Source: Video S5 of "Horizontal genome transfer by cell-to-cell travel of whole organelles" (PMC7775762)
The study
The authors graft two tobacco (Nicotiana tabacum) lines, as stems or as callus, and examine cells at the graft junction by live confocal and electron microscopy. Nuc-kan:YFP plants make YFP in the nucleus and cytosol; Pt-spec:dsRed plants make dsRed inside their plastids.

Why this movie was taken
It is one of the real-time recordings of plastids in callus cells of graft unions. Single-panel confocal time-lapse. Colours are not stated for this file; by the paper's usual display, green is probably plastid dsRed, red chlorophyll autofluorescence (yellow where they overlap), and grey-white probably cell walls stained with calcofluor white. It is not stated whether cells of both graft partners are in view, or whether the tissue was kept in light with sucrose or in darkness without it. The printed clock runs from 0 to 222 s; many file frames are repeats. Scale bar 10 µm. A white arrow added by the authors marks a plastid of interest.

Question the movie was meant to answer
How do individual plastids behave over a few minutes, and where are they relative to the cell walls?

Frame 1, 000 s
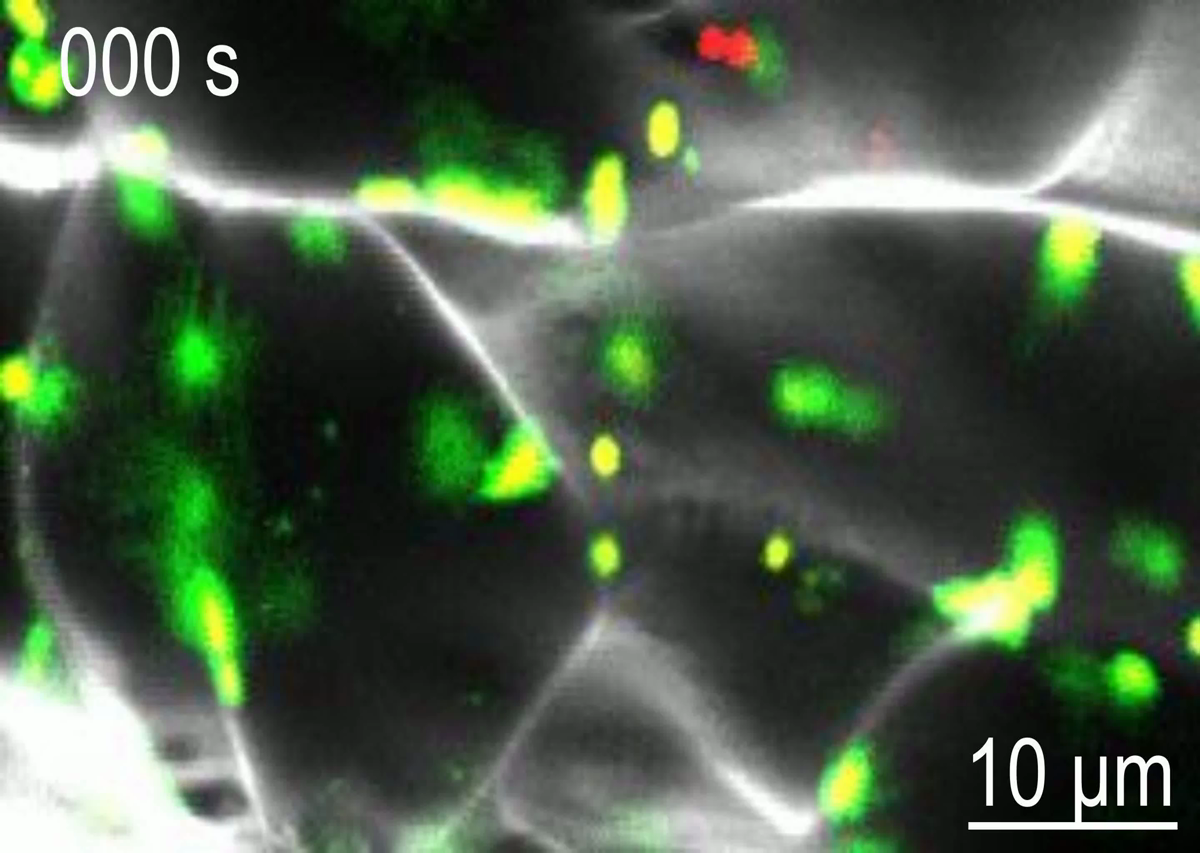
These are callus cells at a tobacco graft junction, where wounded tissue has proliferated and cells of two partners can come to lie wall to wall. Each cell is mostly vacuole, so its plastids sit in a thin layer of cytoplasm pressed against the wall or in strands crossing the vacuole. In other plant cells, actin and myosin move plastids through this layer, and the plastid envelope can change shape and extend stroma-filled tubules. The movie asks whether plastids here move or reshape within minutes, and how close to the walls they come.

At the start, the plastids, probably reported by stromal dsRed, mostly border the probably calcofluor-stained walls around dark, vacuole-like interiors. One wedge-shaped plastid abuts an oblique wall, and several crowd where walls meet. Sizes vary, from rounded bodies under 2 µm to elongated ones or clusters of several micrometres. Chlorophyll often fills only part of the dsRed area, suggesting few thylakoids and stroma extending beyond them, though out-of-focus signal could contribute. One small group shows chlorophyll-type signal without evident dsRed; it could be unlabelled plastids from the other partner or autofluorescent material. A single optical view cannot show motion, or whether any plastid touches or enters a wall.

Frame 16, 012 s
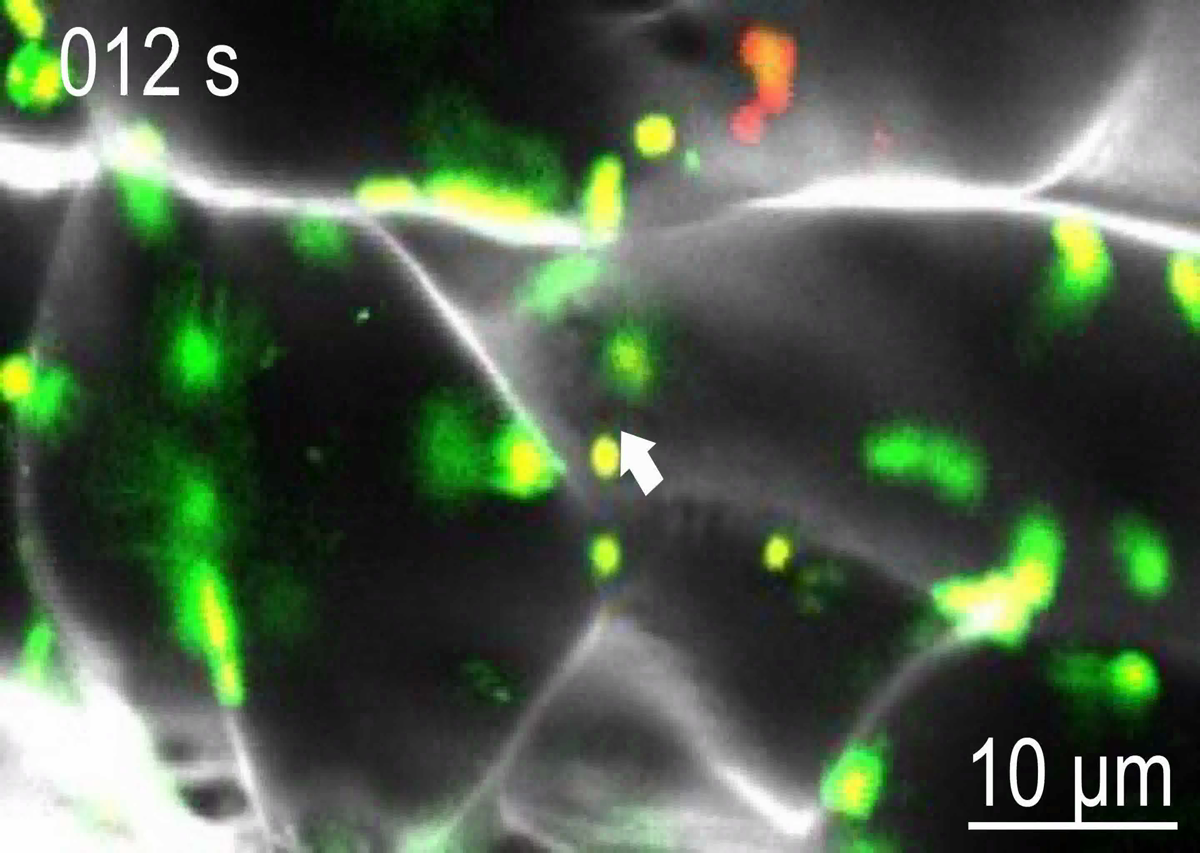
The cytoplasm is actively carrying some plastids while others stay anchored. One elongated dsRed plastid glides about 5-6 µm in 12 s, roughly 0.5 µm/s, and bends as it goes. Its fairly steady, directed path past unmoving walls and neighbours argues against diffusion or stage drift; actomyosin transport or streaming is the probable cause, though neither is labelled.

A small body with chlorophyll-type signal but no evident dsRed slides past a nearly stationary labelled plastid toward the similar group noted earlier, at comparable speed. That mobility makes fixed wall material unlikely, but doesn't show which partner it came from. The group's new mixed signal may be overlap with the dsRed body beside it.

The plastid at the oblique wall rounds up from its wedge, so its envelope is deformable within seconds. Another elongated plastid, with little chlorophyll, comes into focus near the wall junction. The small plastid apparently marked by the arrow has not moved, and no plastid is seen crossing a wall.

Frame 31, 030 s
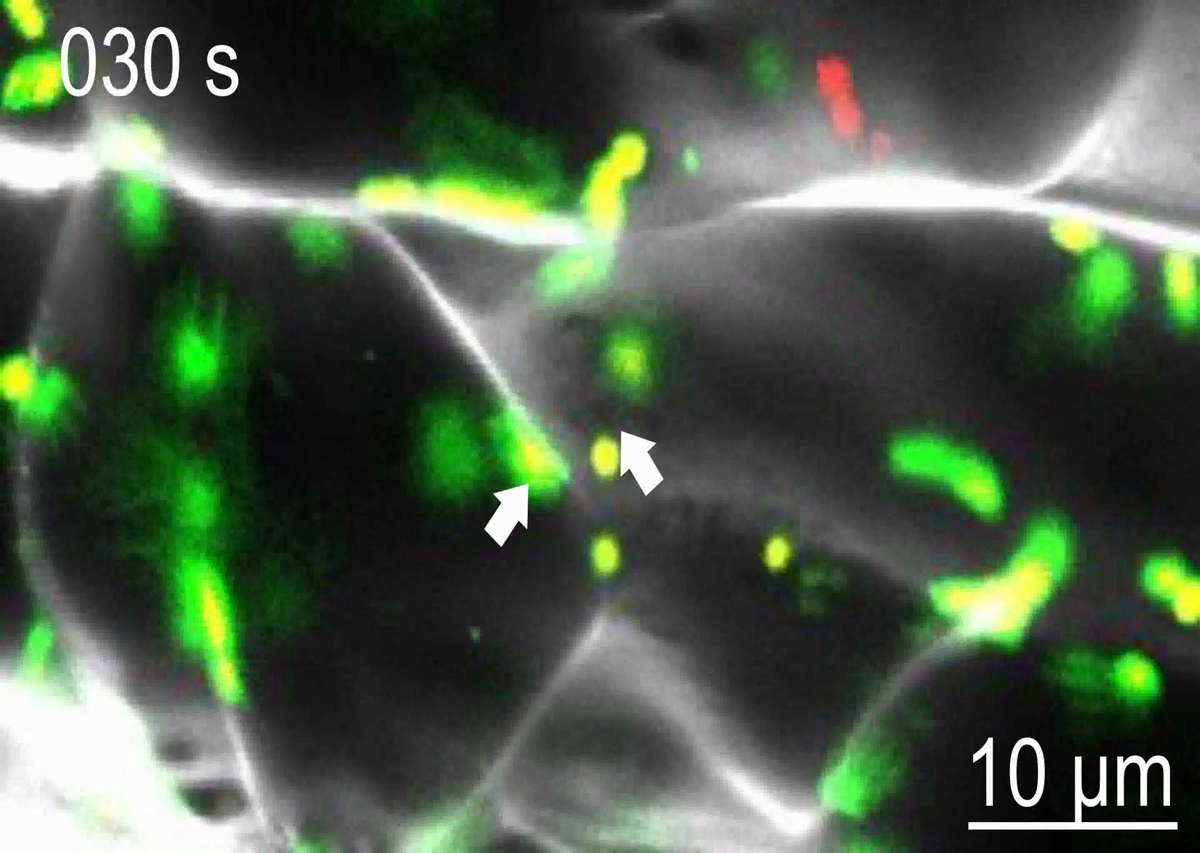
The cytoplasm is sorting plastids apart and together while wall-associated ones stay put and change shape. The chlorophyll-bearing group pulls away from its dsRed neighbour by 18 s and drifts 3-4 µm, about 0.2 µm/s, leaving that plastid behind. Their mixed signal was therefore overlap, with no sign of shared contents. Conversely, a round plastid moves 1-2 µm until it abuts an elongated one at the thick wall. They stay together to 30 s, but contact at this resolution doesn't show fusion.

The plastid at the oblique wall, now marked by a second arrow, flattens along it again within about 3 s and keeps a narrow tip toward the faint end of that wall. Its earlier rounding was thus brief, perhaps partly a focus change. The first arrowed plastid remains still, 1-2 µm beyond the tip, with no visible connection. The bent elongated plastid now only creeps about 1 µm, so movement is intermittent, as expected if actomyosin attachments come and go.

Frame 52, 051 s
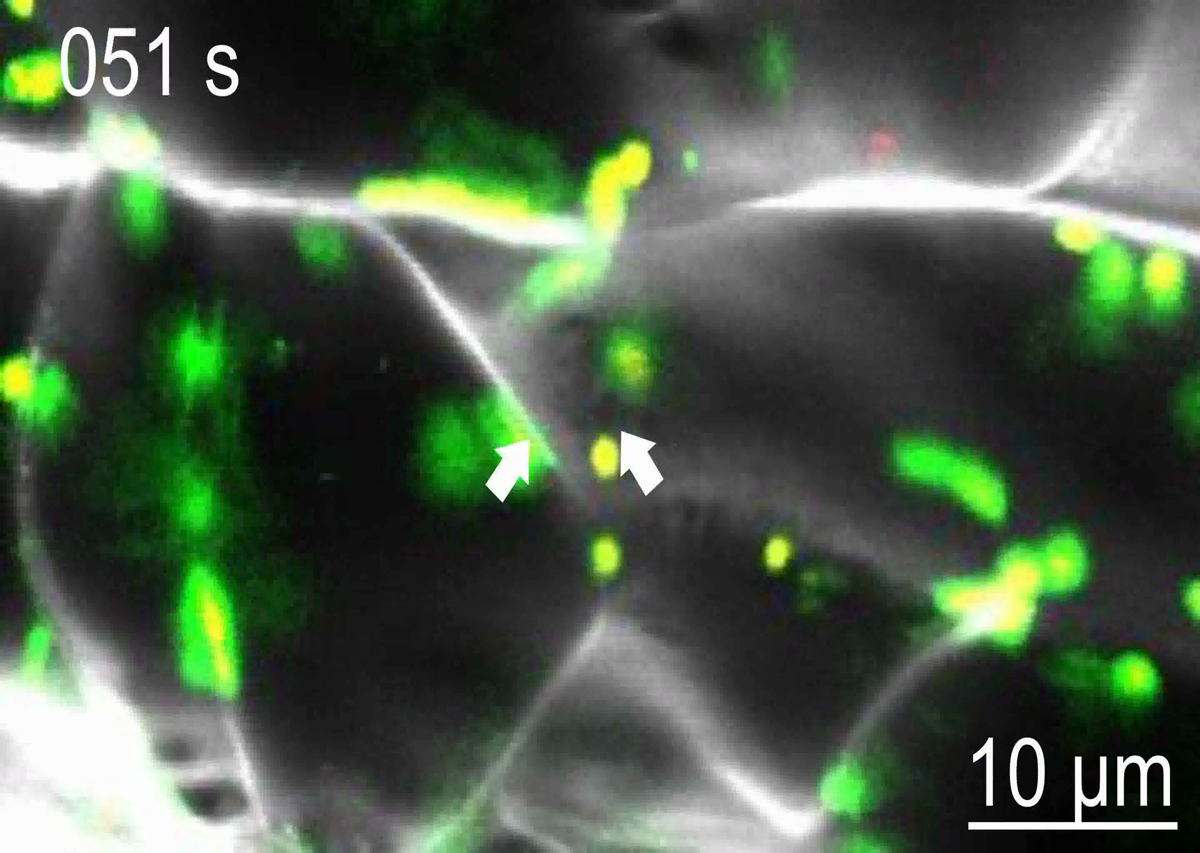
The plastid at the oblique wall now draws back from the gap instead of advancing through it. Its narrow tip recedes by about 1 µm, and most of its chlorophyll signal is lost between 42 and 51 s while dsRed persists beside the wall. The thylakoid-bearing part probably slid or tilted out of focus, since pigment would hardly be degraded this fast. The small arrowed plastid beyond stays still, so nothing is seen passing between them.

Where plastids crowd the end of the curved wall, an elongated lobe narrows from about 39 s and is a rounded body by 48 s, still touching the cluster and showing its own chlorophyll spot. Plastid division usually takes far longer, so two overlapping plastids shifting apart, or a pre-existing dumbbell bending, is likelier.

Transport stays selective: a pair nearby leaves the field while the bent plastid barely moves. The chlorophyll-only group travels about another 4 µm by 45 s, passing close to a faint, stationary chlorophyll-type body that has been there since the start. It then dims and is gone by 51 s, probably carried out of focus, leaving only that stationary body.

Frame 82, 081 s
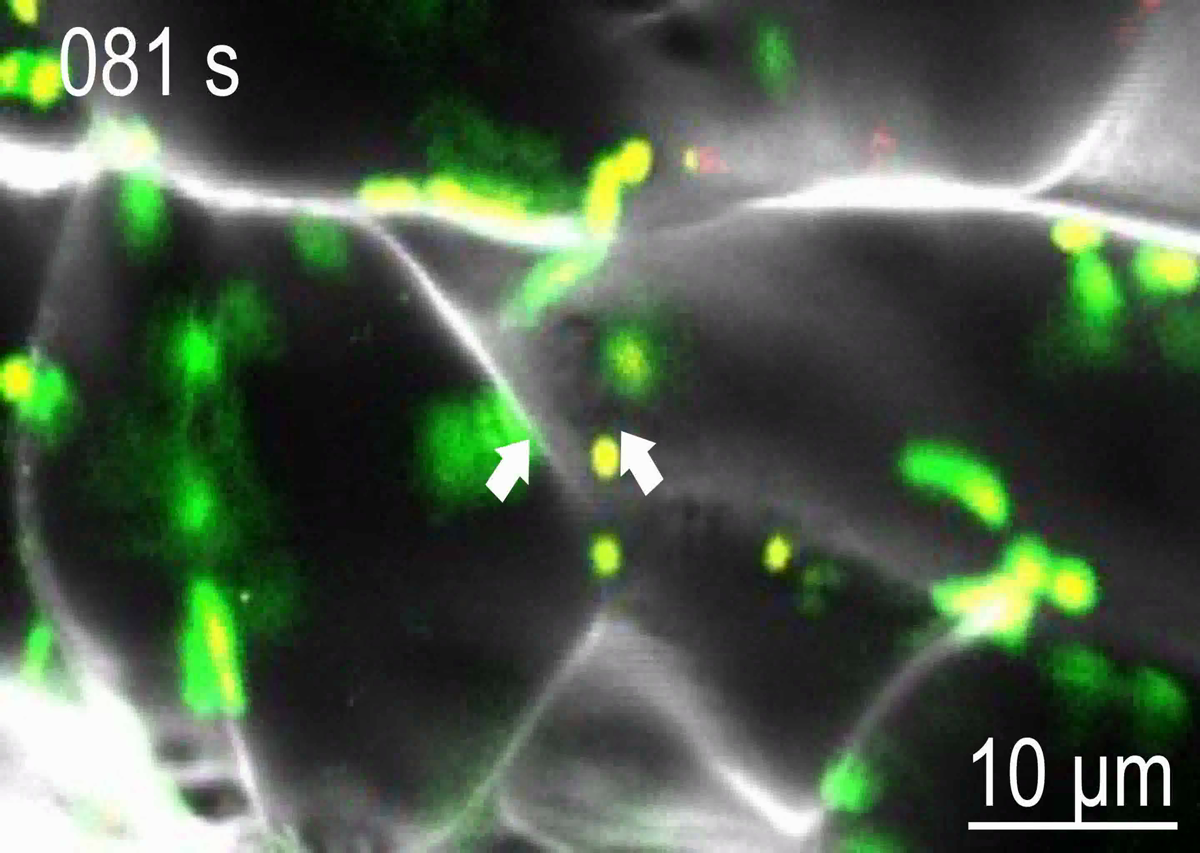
The plastids here are now mostly anchored, and the cytoplasm is rearranging contacts between them rather than carrying them far. At the end of the curved wall, the recently rounded body swings about 1 µm around its neighbour while still touching it, and each keeps its own chlorophyll core. This favours two separate plastids shifting over one dividing, though a thin bridge can't be excluded. Along the thick wall, a gap reopens by 72-75 s between a small end plastid and the longer profile beside it. The same gap was present until about 36 s and had closed by 45 s, so these are probably two bodies touching and parting rather than one constricting. The pair that met by 30 s lies at the other end of this profile and is still joined.

At the oblique wall, the arrowed plastid pulls its edge back by up to another 1 µm before stopping at about 60 s, still without chlorophyll in focus, while the small one beyond stays put. No transfer is seen. In the upper cell, faint chlorophyll-only signal appears beside the small dsRed body, whose new mixed signal may again be overlap, and another such body shows at the edge of the field from about 72 s. Neither can be traced to the group lost some 30 s earlier, so they may be different bodies entering focus.

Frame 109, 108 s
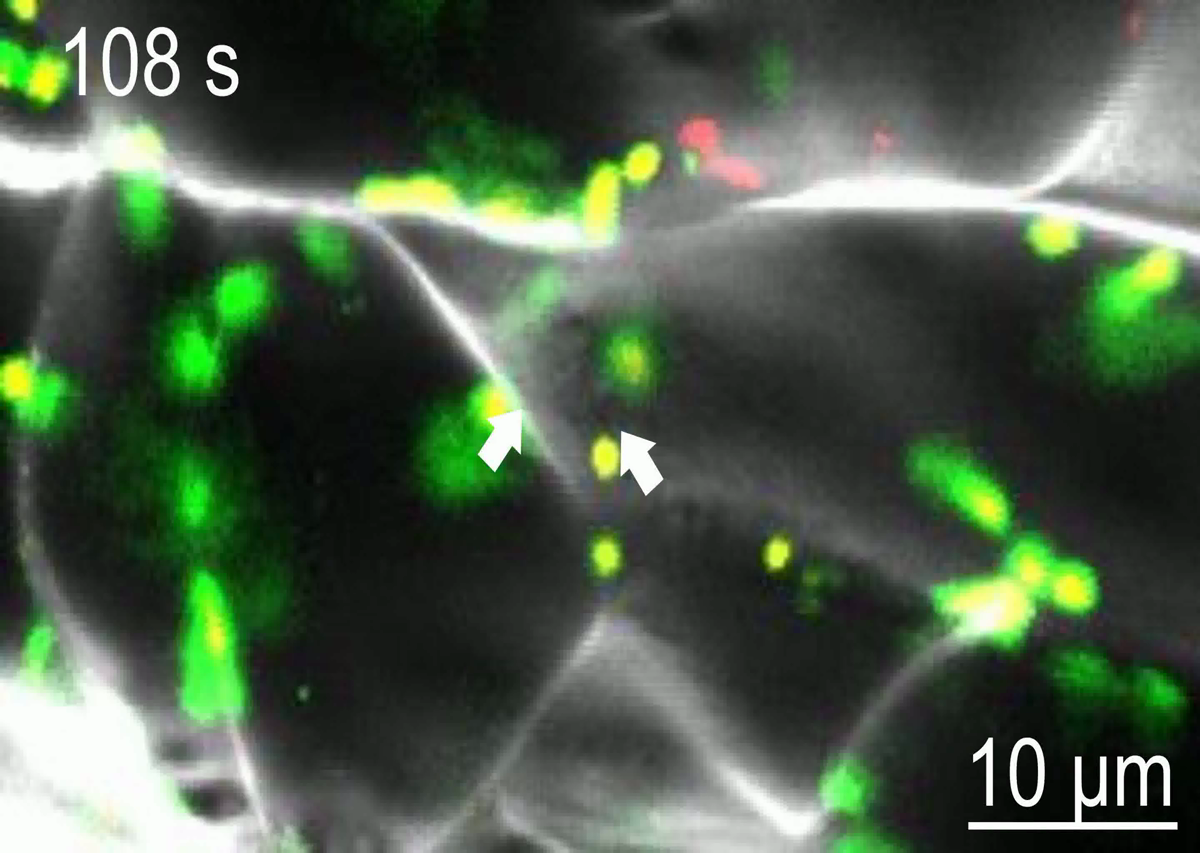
The plastid complex at the oblique wall regains chlorophyll, which weakens any idea that pigment had been lost. A chlorophyll-bearing lobe under 2 µm wide appears against the wall at about 93 s, is bright by 99 s and stays, with the diffuse dsRed body still beside it. Thylakoids tilting or sliding back into focus would explain this, but a separate small plastid arriving is possible. It lies 1-2 µm further from the gap, and the small plastid beyond remains still, so there is still no sign of transfer.

At the end of the thick wall, a round plastid parts from an upright one by about 93 s, more likely contact ending than division finishing, since this takes seconds. The gap near the other end of the long profile closes again as its middle part draws toward the small end plastid, while a second gap of about 1 µm opens on that part's far side. Bodies regrouping along the wall fit this better than progressive constriction at one site. Two chlorophyll-only bodies swell into view nearby, while the small dsRed body loses its mixed signal, which fits overlap. An elongated plastid below largely vanishes between 102 and 108 s, probably by leaving focus.

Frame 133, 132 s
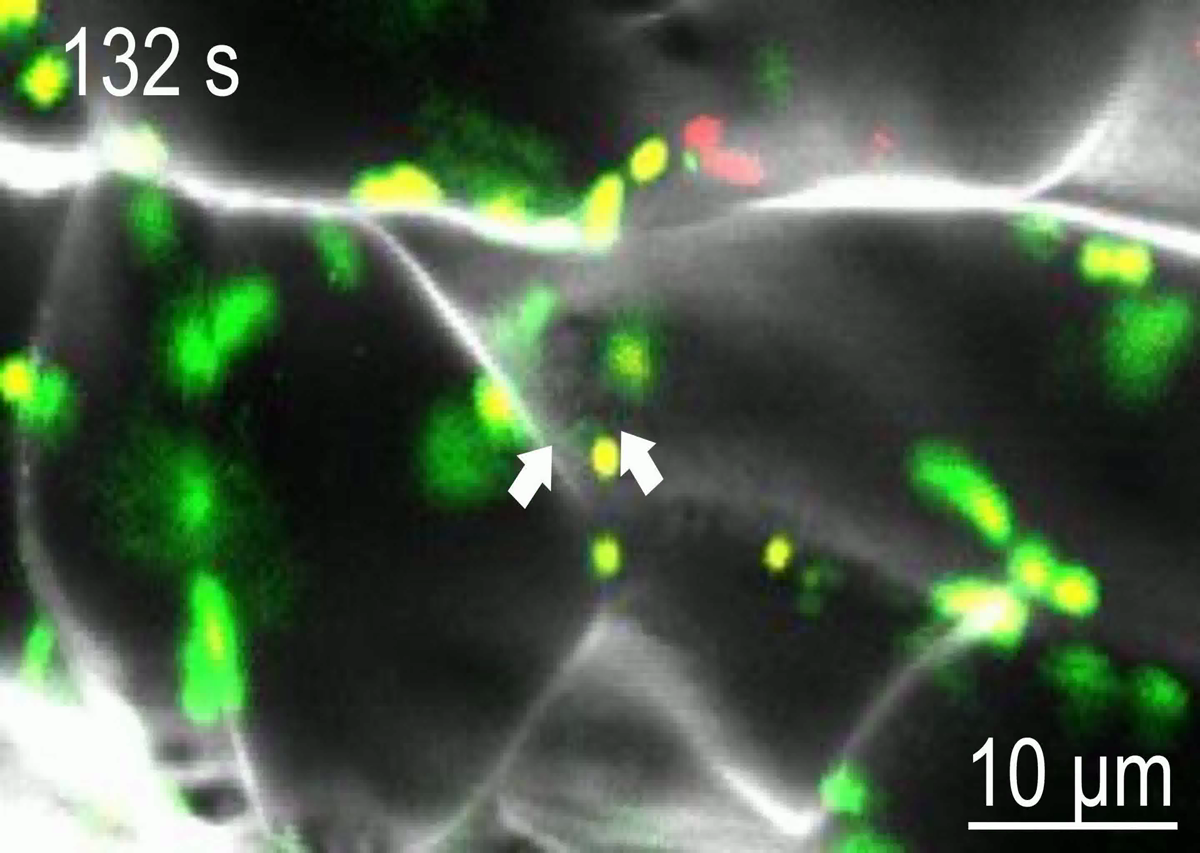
The plastids stay mostly anchored, but their envelopes and contacts keep remodelling. At the oblique wall, the chlorophyll-bearing lobe holds its place until about 126 s. At 129 s its dsRed edge reaches roughly 1 µm further along the wall toward the gap, where the authors have moved the arrow. In the same image a faint band of dsRed-type signal spans the gap between this edge and the small stationary plastid; it is weaker at 132 s. The gap had been empty since about 48 s. A thin stromal extension could do this, but so could something passing through focus, and the band is too faint to show continuity through a wall.

In the same cell, two chlorophyll-poor plastids close the space between them, the upper one elongating until they touch. A faint thread seems to join them early on, possibly a stromule, but contact does not show fusion. On the thick wall, the middle of the former long profile packs against the small end plastid to form a dome, and the second gap beyond it widens, supporting separate bodies that regroup. The elongated plastid lost from below this wall is back in focus from 111 s, shorter, and creeps toward the far face of the oblique wall.

Further along, a two-lobed plastid or pair appears by 114 s and creeps at about 0.1 µm/s. Its shape fits late division or two neighbours touching, while the round plastid near it fades, probably out of focus.

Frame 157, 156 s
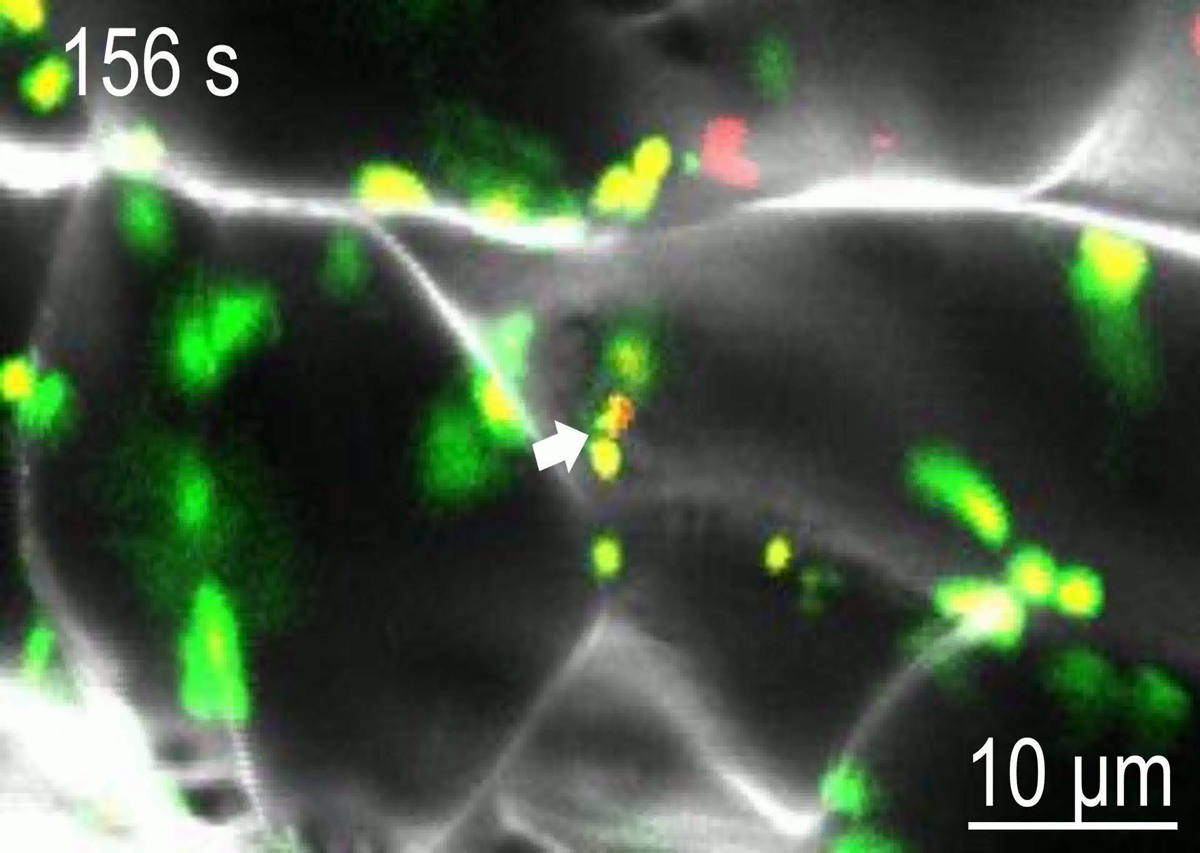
A small mobile body has entered the gap beyond the oblique wall, but its origin is unresolved. At 141 s a short chlorophyll-bearing tongue extends from the lobe toward the gap and is withdrawn by 144 s. At 144 s dsRed-type specks lie against the stationary small plastid, and at 147 s a ragged dsRed band with a weak chlorophyll speck spans the gap from wall to plastid; it is almost gone by 150 s. At 153 s a chlorophyll-rich body sits on that plastid, and by 156 s it is an irregular body of about 1.5-2 µm with both signals, where the arrow now points. This could be one plastid squeezing across, as the authors' arrows imply. But the signal appears at the far side before mid-gap, which is not a simple outward path, and similar brief specks drift through the vacuole of the lobe's cell. Chlorophyll in the lobe does not fall, staying at 2.0-2.4 µm² in area, so the lobe shows no sign of having shed a piece, and the wall opening itself is not resolved. The body's uneven signals probably reflect movement during scanning, so they are weak evidence of identity.

Across the oblique wall from the lobe, the chlorophyll-poor plastid that crept toward this wall spreads into a wedge against it. At the thick wall's end, the upright plastid rounds, leaves the wall and rejoins its former neighbour. The two-lobed plastid bends onto a dsRed plastid that comes into focus with its own chlorophyll; by 153 s they form one compact profile, with no separation into daughters.

